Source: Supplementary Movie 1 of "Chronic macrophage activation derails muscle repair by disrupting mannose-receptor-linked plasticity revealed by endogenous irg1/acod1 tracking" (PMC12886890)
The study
The authors amputate part of the tail, including skeletal muscle, of 2-day-old zebrafish embryos and image macrophages in the living animal, in normal fish and in fish with chronic inflammation.

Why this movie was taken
It is part of the basic description of the early injury response in normal fish; this animal is wild-type ("WT (+/+)"). Blue (mpeg1:BFP) marks all macrophages. Green (irg1-KI:GFP, one knock-in copy) reports expression of irg1, a gene used as a marker of macrophage activation; brighter green means more reporter. Cells with both look cyan. Red (kdrl:mCherry) marks blood vessels. Single panel, 3D view; the cut site is at the left, marked by a dotted line at the start. Some tracked cells carry a number and an arrow. Confocal stacks of 38 slices, 3 µm apart, were taken every 4 min from about 5 to 14 h after amputation; the printed clock starts at 0:00:00 and ends at 8:55:59. Scale bar 50 µm.

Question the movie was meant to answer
Where are macrophages over these hours, how do they move, and does their irg1 reporter signal change, and if so where and when?

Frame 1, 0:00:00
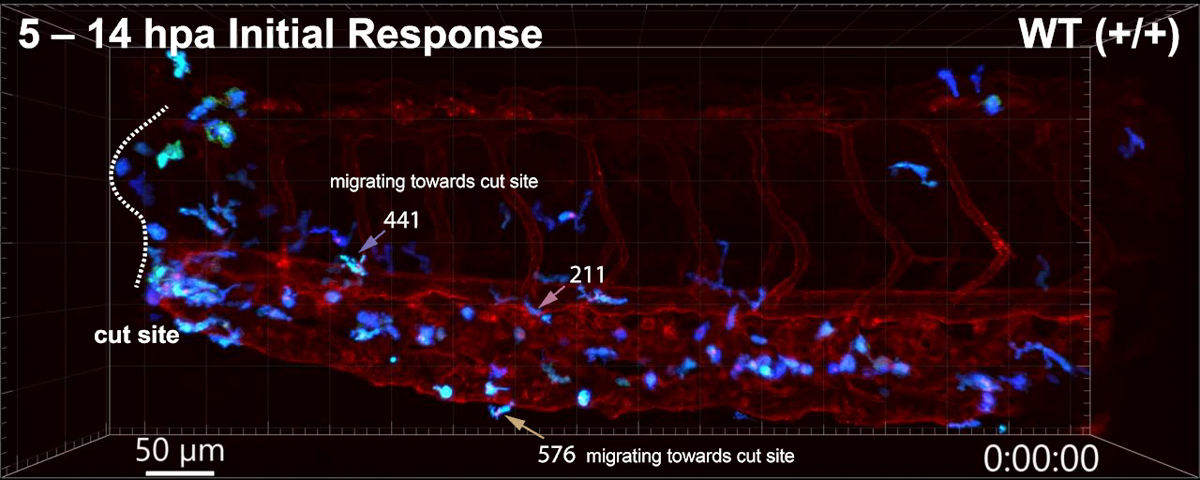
This is a wounded zebrafish tail in which macrophages must find damaged tissue, clear debris and tune inflammation. kdrl:mCherry outlines the main axial vessels, the intersegmental vessels crossing the muscle, and the ventral venous plexus. That plexus is the caudal haematopoietic tissue, known at this age to house blood progenitors and many macrophages. Wounds generally release damage signals and chemoattractants that draw macrophages through tissue. Irg1 (Acod1) makes itaconate, a mitochondrial metabolite that restrains inflammation, and activated macrophages induce the gene. The knock-in GFP reports that induction with a delay and can outlast it. The movie therefore tests whether activation accompanies arrival at the wound or begins elsewhere.

At about 5 h after amputation, recruitment is already under way: mpeg1:BFP macrophages line the cut and crowd its ventral corner, where the vascular tissue was severed. Many others remain in the haematopoietic tissue, probably a nearby reserve, while branched cells lie among the muscle segments. Activation is uneven. Several rounded macrophages near the dorsal cut and many in the ventral cluster carry reporter, yet neighbours at the wound show mostly BFP. Cell 441, some 170 µm from the cut, is already double-positive, as are some plexus cells, so wound contact may not be required. Cell 211, about 300 µm away beside the axial vessels, is still mostly BFP. One frame cannot show where the positive cells switched on, or their direction of travel.

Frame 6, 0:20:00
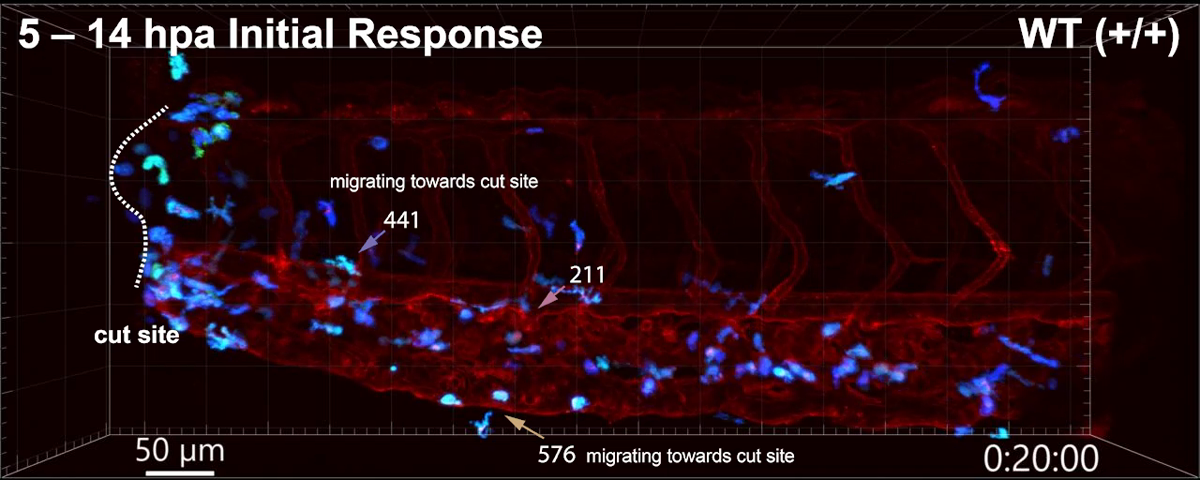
Recruitment and local exploration are running side by side. A long-range traveller in the muscle region, far from the wound, covers roughly 60 µm toward the cut in 20 minutes (about 3 µm/min), stretching and shortening as it crawls. Cell 576 works its way more slowly toward the wound along the ventral margin, outside the haematopoietic tissue, and 441 shifts only slightly while its branches are remodelled. Such differences probably reflect tissue resistance as well as guidance strength; other distant macrophages move without a clear wound-directed course, so not every cell is responding alike.

At the cut, macrophages largely stay. The brightest irg1-reporter cell near the dorsal edge repeatedly changes from elongated to compact to curved yet hardly travels, suggesting local probing or debris handling, though no engulfment is resolved. Reporter remains uneven, and no followed cell convincingly switches on. GFP synthesis and maturation make 20 minutes a short window for detecting induction.

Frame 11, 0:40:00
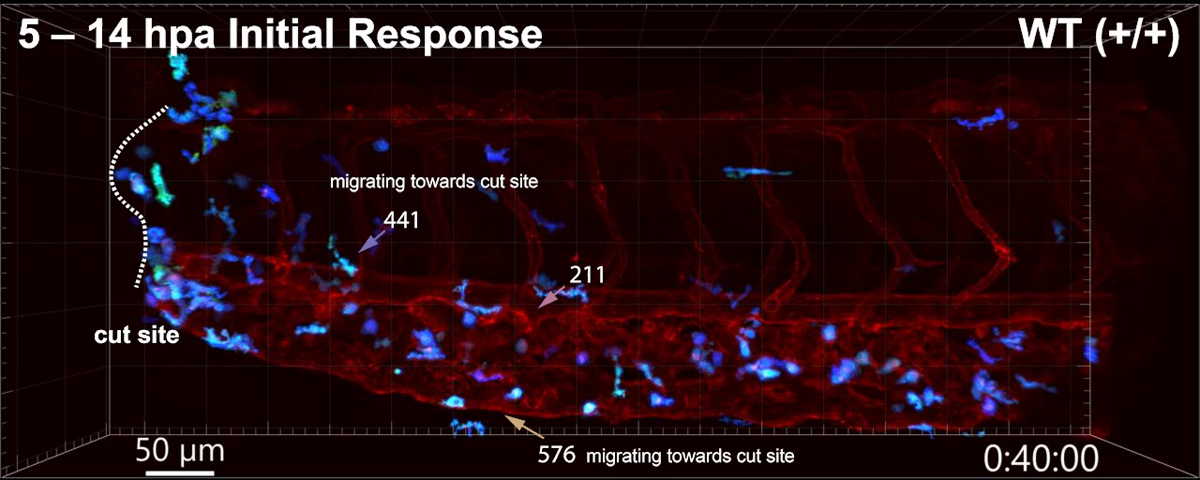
Macrophages keep converging on the wound, and crawling and activation still look separable. The long-range traveller in the muscle holds its course, covering another 65 µm or so at just over 3 µm/min and ending thin and drawn out. Nearer the cut, a macrophage with strong mpeg1:BFP but little visible irg1 reporter pushes a long protrusion woundward, then brings up its body, advancing roughly 40 µm; such cycles suggest front extension followed by rear contraction. By contrast, reporter-bright 441 remodels its branches almost in place, while 576 gains only about 10 µm. Mostly BFP 211 slides woundward along the axial vessels and sprouts branches; both its markers brighten together, which suggests it is coming nearer the surface more than inducing irg1.

At the wound edge, one mostly BFP macrophage moves to lie beside the brightest reporter cell, which changes shape but stays local. Whether they signal to each other or share a target is unknown.

A small GFP-positive body without obvious BFP appears within 4 minutes near 441, lingers, then vanishes. That is too abrupt for gene induction; a passing non-macrophage cell or autofluorescent material is possible. No tracked macrophage clearly switches on.

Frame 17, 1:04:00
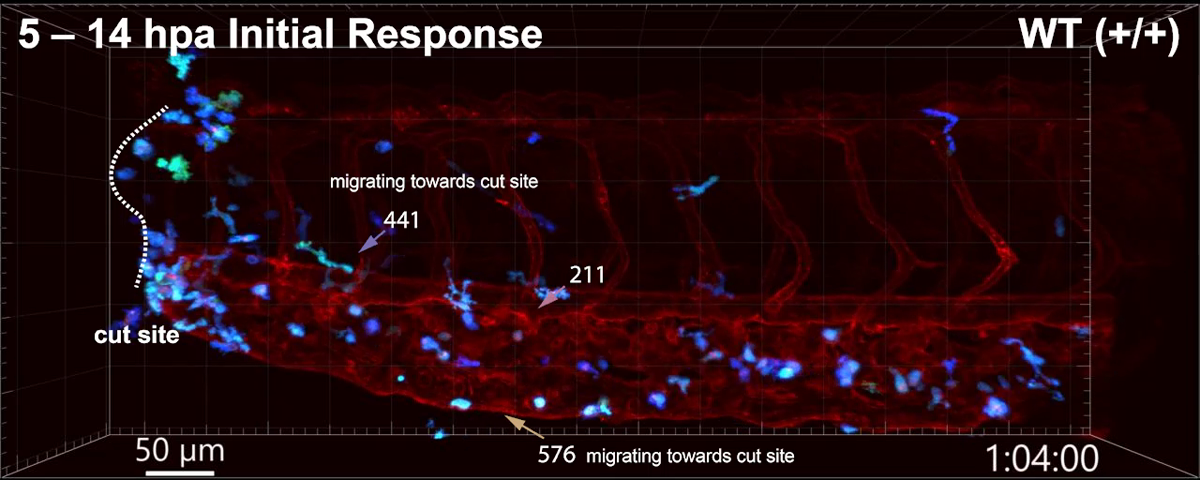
Macrophage 441 has switched from remodelling in place to polarising toward the wound. Its branched front extends about 25 µm while its rear barely shifts, leaving a long, thin cell, probably with new adhesions ahead and the rear not yet released. It was already reporter-bright, so irg1 expression does not prevent directed crawling.

The long-range traveller, which also appears modestly reporter-positive far from the cut, slows and branches around 0:48–0:56, then resumes its course. It averages about 1.5 µm/min, half its earlier pace; branching at a pause may be path-searching around muscle or vessel. Cell 576 gains about 20 µm, mostly late.

Near the dorsal cut, a mostly BFP macrophage crawls roughly 45 µm in 12 minutes and joins the cluster. The brightest reporter cell stays nearby, reaching toward that cluster at about 0:56 before compacting again. This could be brief contact or probing of debris. In 441 the reporter slowly gains on BFP, too gradually to call an onset, and no tracked macrophage convincingly switches on.

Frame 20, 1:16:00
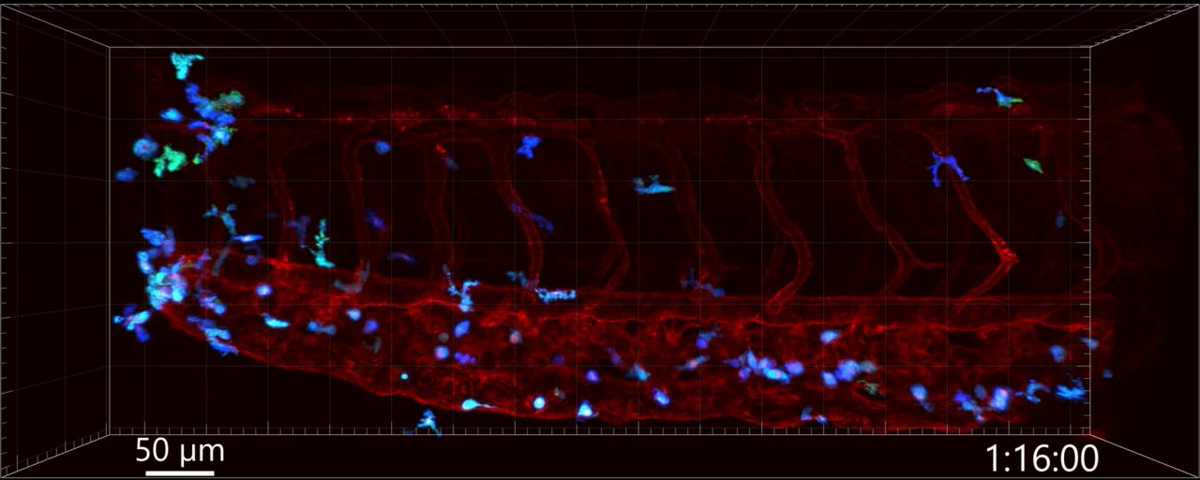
Macrophage 441 completes part of its crawling cycle, then changes course. It shortens its trailing end by roughly 15 µm by 1:12, yet the woundward tip barely advances. A branched process instead rises dorsally near an intersegmental vessel, while the original front thins. Competing protrusions probably allow it to test routes, so the earlier polarisation was not a lasting commitment.

The long-range traveller stretches and then compacts, gaining about 30 µm (2.5 µm/min) woundward. By contrast, a mostly BFP macrophage farther from the cut moves ventrally along an intersegmental vessel and branches, so not all movement there is recruitment. Cell 576 advances only slightly.

At the dorsal wound, the brightest reporter cell again remodels locally. By 1:16 a cluster macrophage extends a thin, GFP-tipped process toward it; contact or material transfer cannot be resolved.

Far from the cut, a BFP/GFP-positive cell appears within 4 minutes, more likely by entering the volume than by inducing irg1. Tracked cells show no convincing switch-on.

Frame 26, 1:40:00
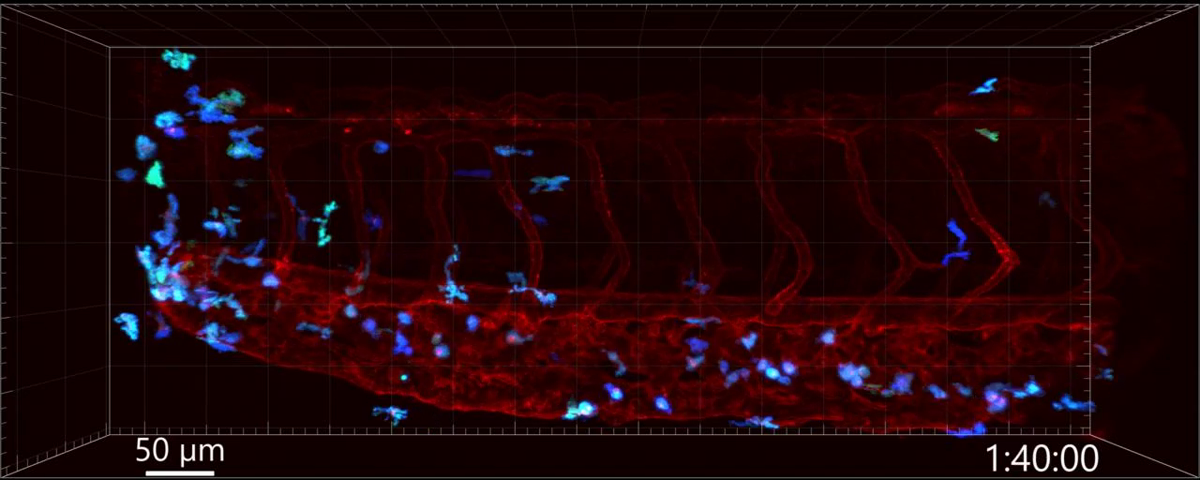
Macrophages are both converging on the wound and rearranging within it. The long-range traveller stretches out by 1:24, then speeds up from about 1.5 to nearly 4 µm/min and gains roughly 75 µm. Cell 576 now adds about 25 µm. By contrast, reporter-bright 441 withdraws its ventral base by about 15 µm while holding its dorsal process. The dorsal branch has therefore won the earlier competition, without bringing the cell closer to the cut.

At the dorsal wound, the macrophage with the GFP-tipped process retracts it, leaves the cluster and moves about 20 µm away from the cut, where a mostly BFP newcomer joins it. The brightest reporter cell condenses and shifts about 15 µm toward the edge. Arrival is thus not permanent docking; macrophages probably keep resampling local cues.

In the ventral plexus, reporter-bright macrophages press together from 1:24, yet a rounded and a flattened outline can still be told apart at 1:40. That is contact or overlap; engulfment is not shown.

Macrophage 211, reaching dorsally from the axial vessels about 250 µm from the cut, carries more GFP than an hour ago with steady BFP. This could be the start of induction, though the step is small.

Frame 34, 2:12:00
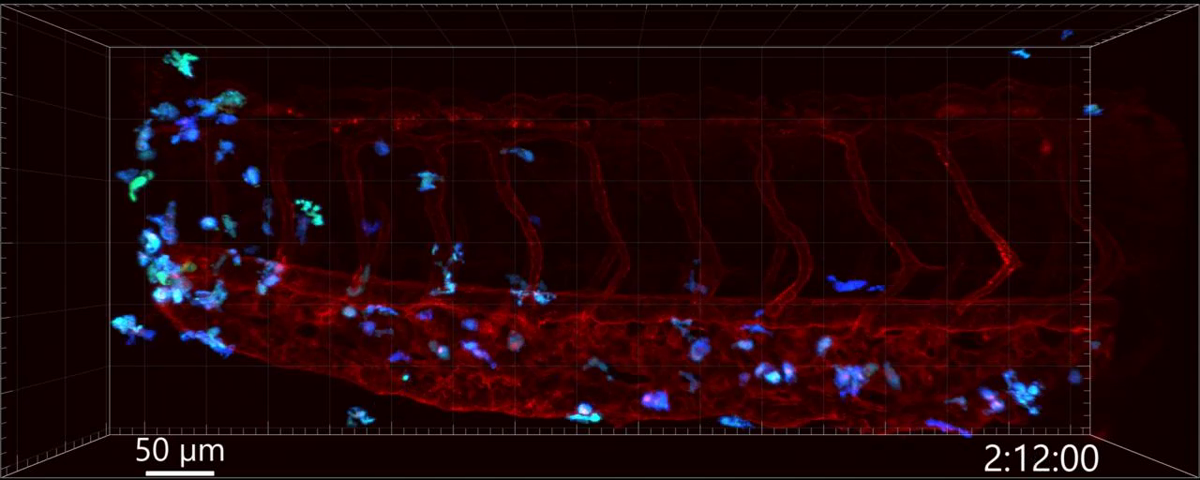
Wound-directed recruitment is reaching farther from the injury. The mostly BFP macrophage that had been following an intersegmental vessel ventrally now turns toward the cut. It branches with little net progress until about 1:52, lengthens along the tail axis by 2:00, then crawls at 4 µm/min or more, covering roughly 75 µm overall. One front probably won out over competing ones, although guidance by muscle or vessel remains possible. It stays mostly BFP, so strong irg1 reporter is not needed for fast crawling.

The long-range traveller gains another 85 µm or so, fastest while stretched out between 1:52 and 2:00, then compacts. Cell 576 pauses until about 1:56 before advancing some 25 µm. Cell 441 loops and compacts, gaining only about 10 µm. Dorsally, far from the wound, another macrophage moves away from the cut. In the ventral plexus the joined reporter-bright macrophages separate again by 1:56, so their meeting was transient contact, not engulfment.

At the dorsal cut, the brightest reporter cell hooks, curls and settles at the outer edge, while the two adjoining macrophages behind it separate. In 211, still beside the axial vessels, the reporter keeps gaining on an almost steady BFP signal. A slow, continuous rise suits GFP building up after induction better than a sudden change of depth.

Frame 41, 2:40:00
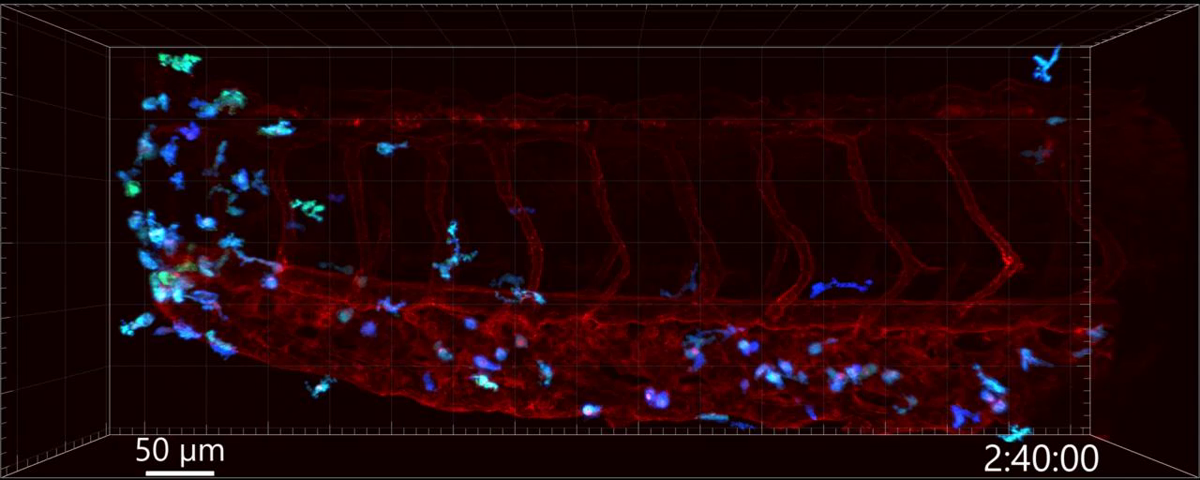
Recruitment proves reversible far from the wound while activated cells keep advancing nearer it. The mostly BFP macrophage that had turned toward the cut lunges about 50 µm to an intersegmental vessel by 2:20, then reverses and gives back most of that by 2:40, so its earlier commitment did not last. A weak or conflicting gradient, or the vessel acting as an obstacle, could explain this. The long-range traveller also stops: by 2:28 it reaches a rounded, stationary macrophage about 200 µm from the cut and overlaps it, so even a persistent run can end at a neighbour.

By contrast, a reporter-bright macrophage at the ventral margin leaves a rounded neighbour and crawls some 70 µm woundward, near 2.5 µm/min: strong irg1 reporter is compatible with sustained migration well short of the cut. Cell 576 gains about 30 µm, stalling after 2:32. Macrophage 211 sends long branches dorsally and shifts its body off the axial vessels into the muscle.

Below the dorsal vessel, an approaching macrophage gains GFP relative to BFP between 2:16 and 2:40. It is a candidate for irg1 induction before arrival, but two bodies of different brightness may overlap there from 2:32.

At the edge, the brightest reporter cell reaches toward the ventral cluster at 2:24, then rounds up.

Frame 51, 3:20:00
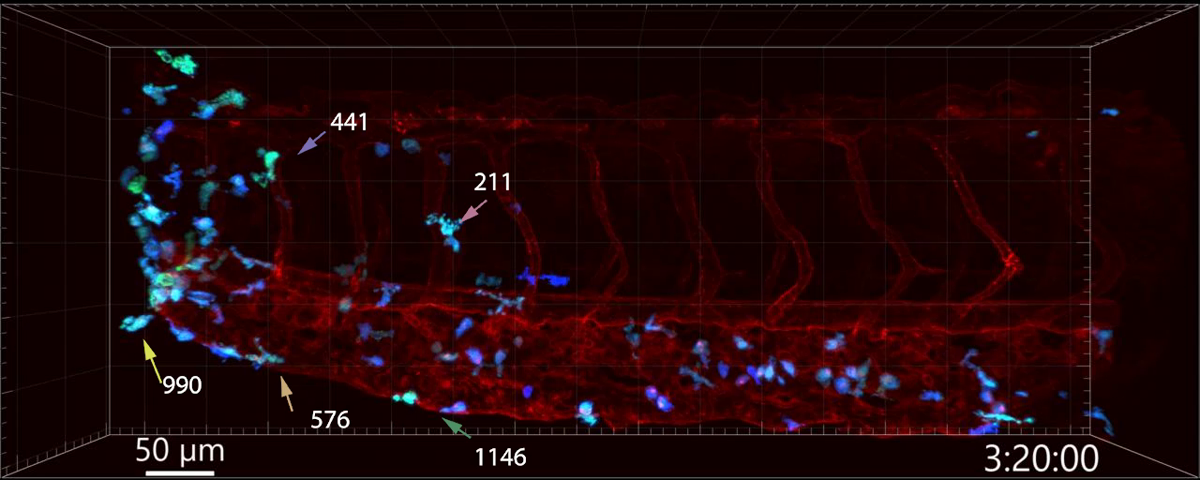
A macrophage that has never touched the wound has become plainly irg1-positive. Macrophage 211, followed without a break since 0:00:00 as it crept along the axial vessels and climbed into the muscle, has gone from mostly BFP to double-positive. Its GFP-to-BFP ratio has doubled, from about 0.4 to 0.8, while BFP stayed bright, so BFP loss does not explain the rise. It lies about 250 µm from the cut. A rise over hours fits gene induction and GFP build-up; its trigger is not reported.

Recruitment resumes too. The mostly BFP macrophage that had reversed crosses three intersegmental vessel positions just dorsal to the axial vessels, covering about 205 µm woundward and reaching roughly 9 µm/min between 3:00 and 3:08. The vessel is no lasting barrier, and this cell shows almost no reporter.

Cell 441 elongates dorsally, passes an intersegmental vessel and gains about 40 µm, mostly between 2:52 and 3:08. Cell 576 gains about 45 µm and reaches macrophages lining the margin, while 990 remodels at the corner. The newly labelled 1146 is a rounded, mostly BFP cell in the ventral plexus; the reporter-bright macrophage that had crawled past it waits at the margin, woundward of it. At 3:04 a double-positive cell, probably the traveller, leaves its rounded neighbour and drifts slightly trunkward.

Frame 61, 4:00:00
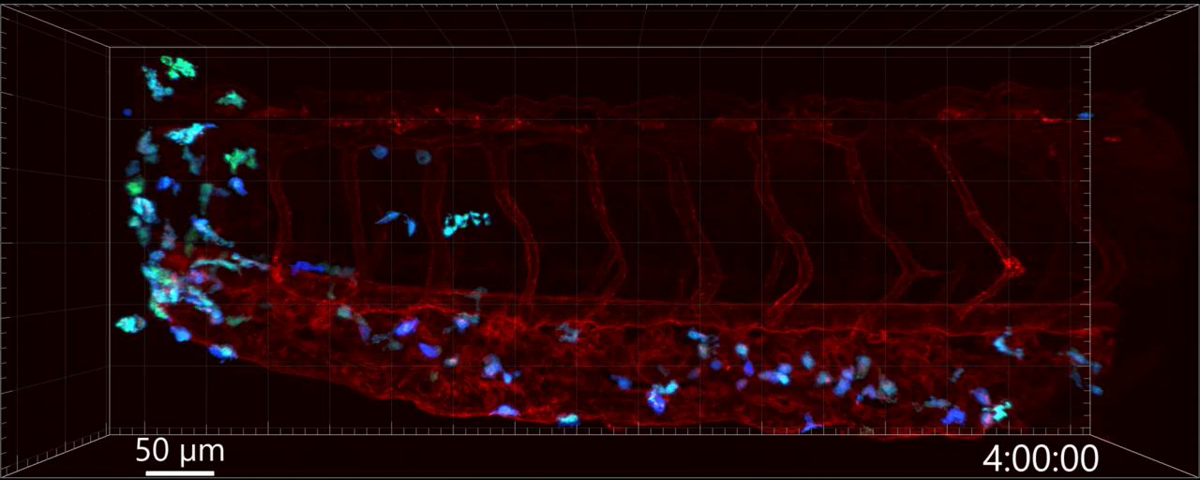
Activation keeps building in 211 while it stays in the muscle about 250 µm from the cut. Its GFP-to-BFP ratio rises from about 0.8 to 0.9 with BFP unchanged, although the cell drifts only 10–15 µm, slightly trunkward. Induction can therefore proceed without wound contact or homing.

Recruitment continues in bursts. The mostly BFP recruit from the distant muscle gains about 180 µm woundward. It runs at roughly 8 µm/min until 3:28, branches beside 211 and slows until 3:48, then speeds up above 5 µm/min just dorsal to the axial vessels. A second, paler macrophage appears separate as it leaves, so the forked form may have included two overlapping cells rather than purely competing fronts.

Reporter-bright 441 compacts and gains about 20 µm, mostly after 3:40. Macrophage 990 stays at the ventral wound corner, rounding up as its reporter slowly gains on BFP. Cell 576 can no longer be separated from the ventral-margin macrophages after about 3:32.

Cell 1146 remains mostly BFP and creeps about 40 µm trunkward along the ventral plexus. The reporter-bright macrophage beside it turns back from the margin and fades between 3:48 and 4:00, too abruptly for GFP turnover; sinking deeper into the plexus is likelier. A small rounded double-positive body near the ventral margin appears only at 3:44–3:48, perhaps a passing cell.

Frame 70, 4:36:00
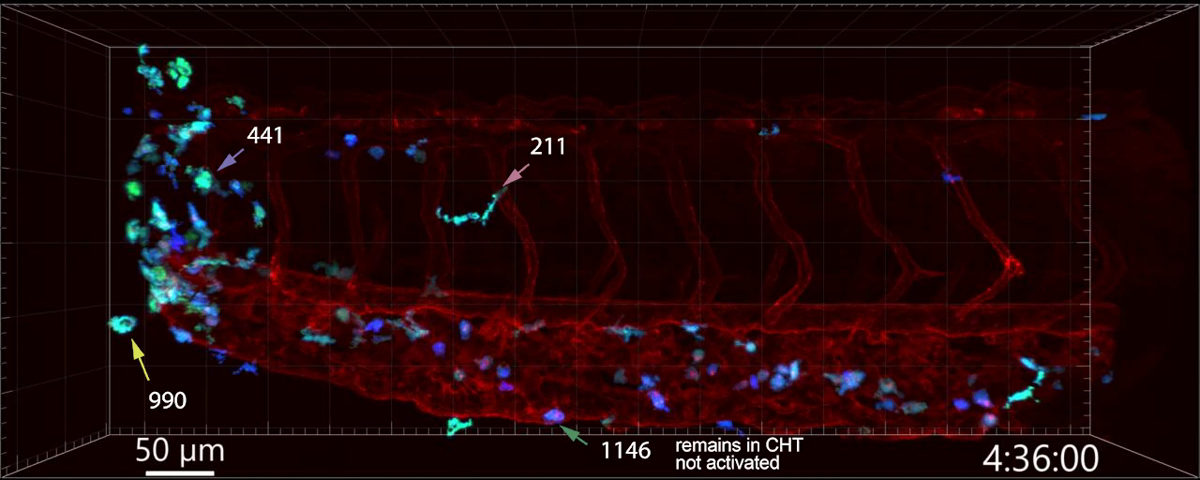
The mostly BFP recruit from distant muscle reaches the wound and stops running, so arrival changes behaviour before any visible irg1 induction. This cell covers about 50 µm at nearly 7 µm/min until 4:08, slows beside the ventral cluster and by 4:16 almost stops, becoming short and branched. Dense local cues or adhesion to debris and neighbours probably override directed crawling. Twenty minutes later it still shows almost no reporter, though GFP lag could hide early induction.

Reporter-bright 441 gains about 30 µm, mostly before 4:24, then compacts among the wound macrophages; it was activated before arrival. In the muscle, 211 stretches toward an intersegmental vessel without advancing, and its GFP and BFP are now about equal. The paler macrophage left near it climbs dorsally about 50 µm. At the ventral corner, 990 swells into a ring around a dark centre, consistent with a large vacuole, though its contents are unlabelled.

Far from the cut, a double-positive plexus cell elongates and creeps dorsally, slightly away from the wound. The reporter-bright ventral macrophage that had faded reappears at the margin by 4:08, so it had only gone deeper. Cell 1146, annotated as not activated, stays mostly BFP and shifts another 35 µm trunkward within the haematopoietic tissue.

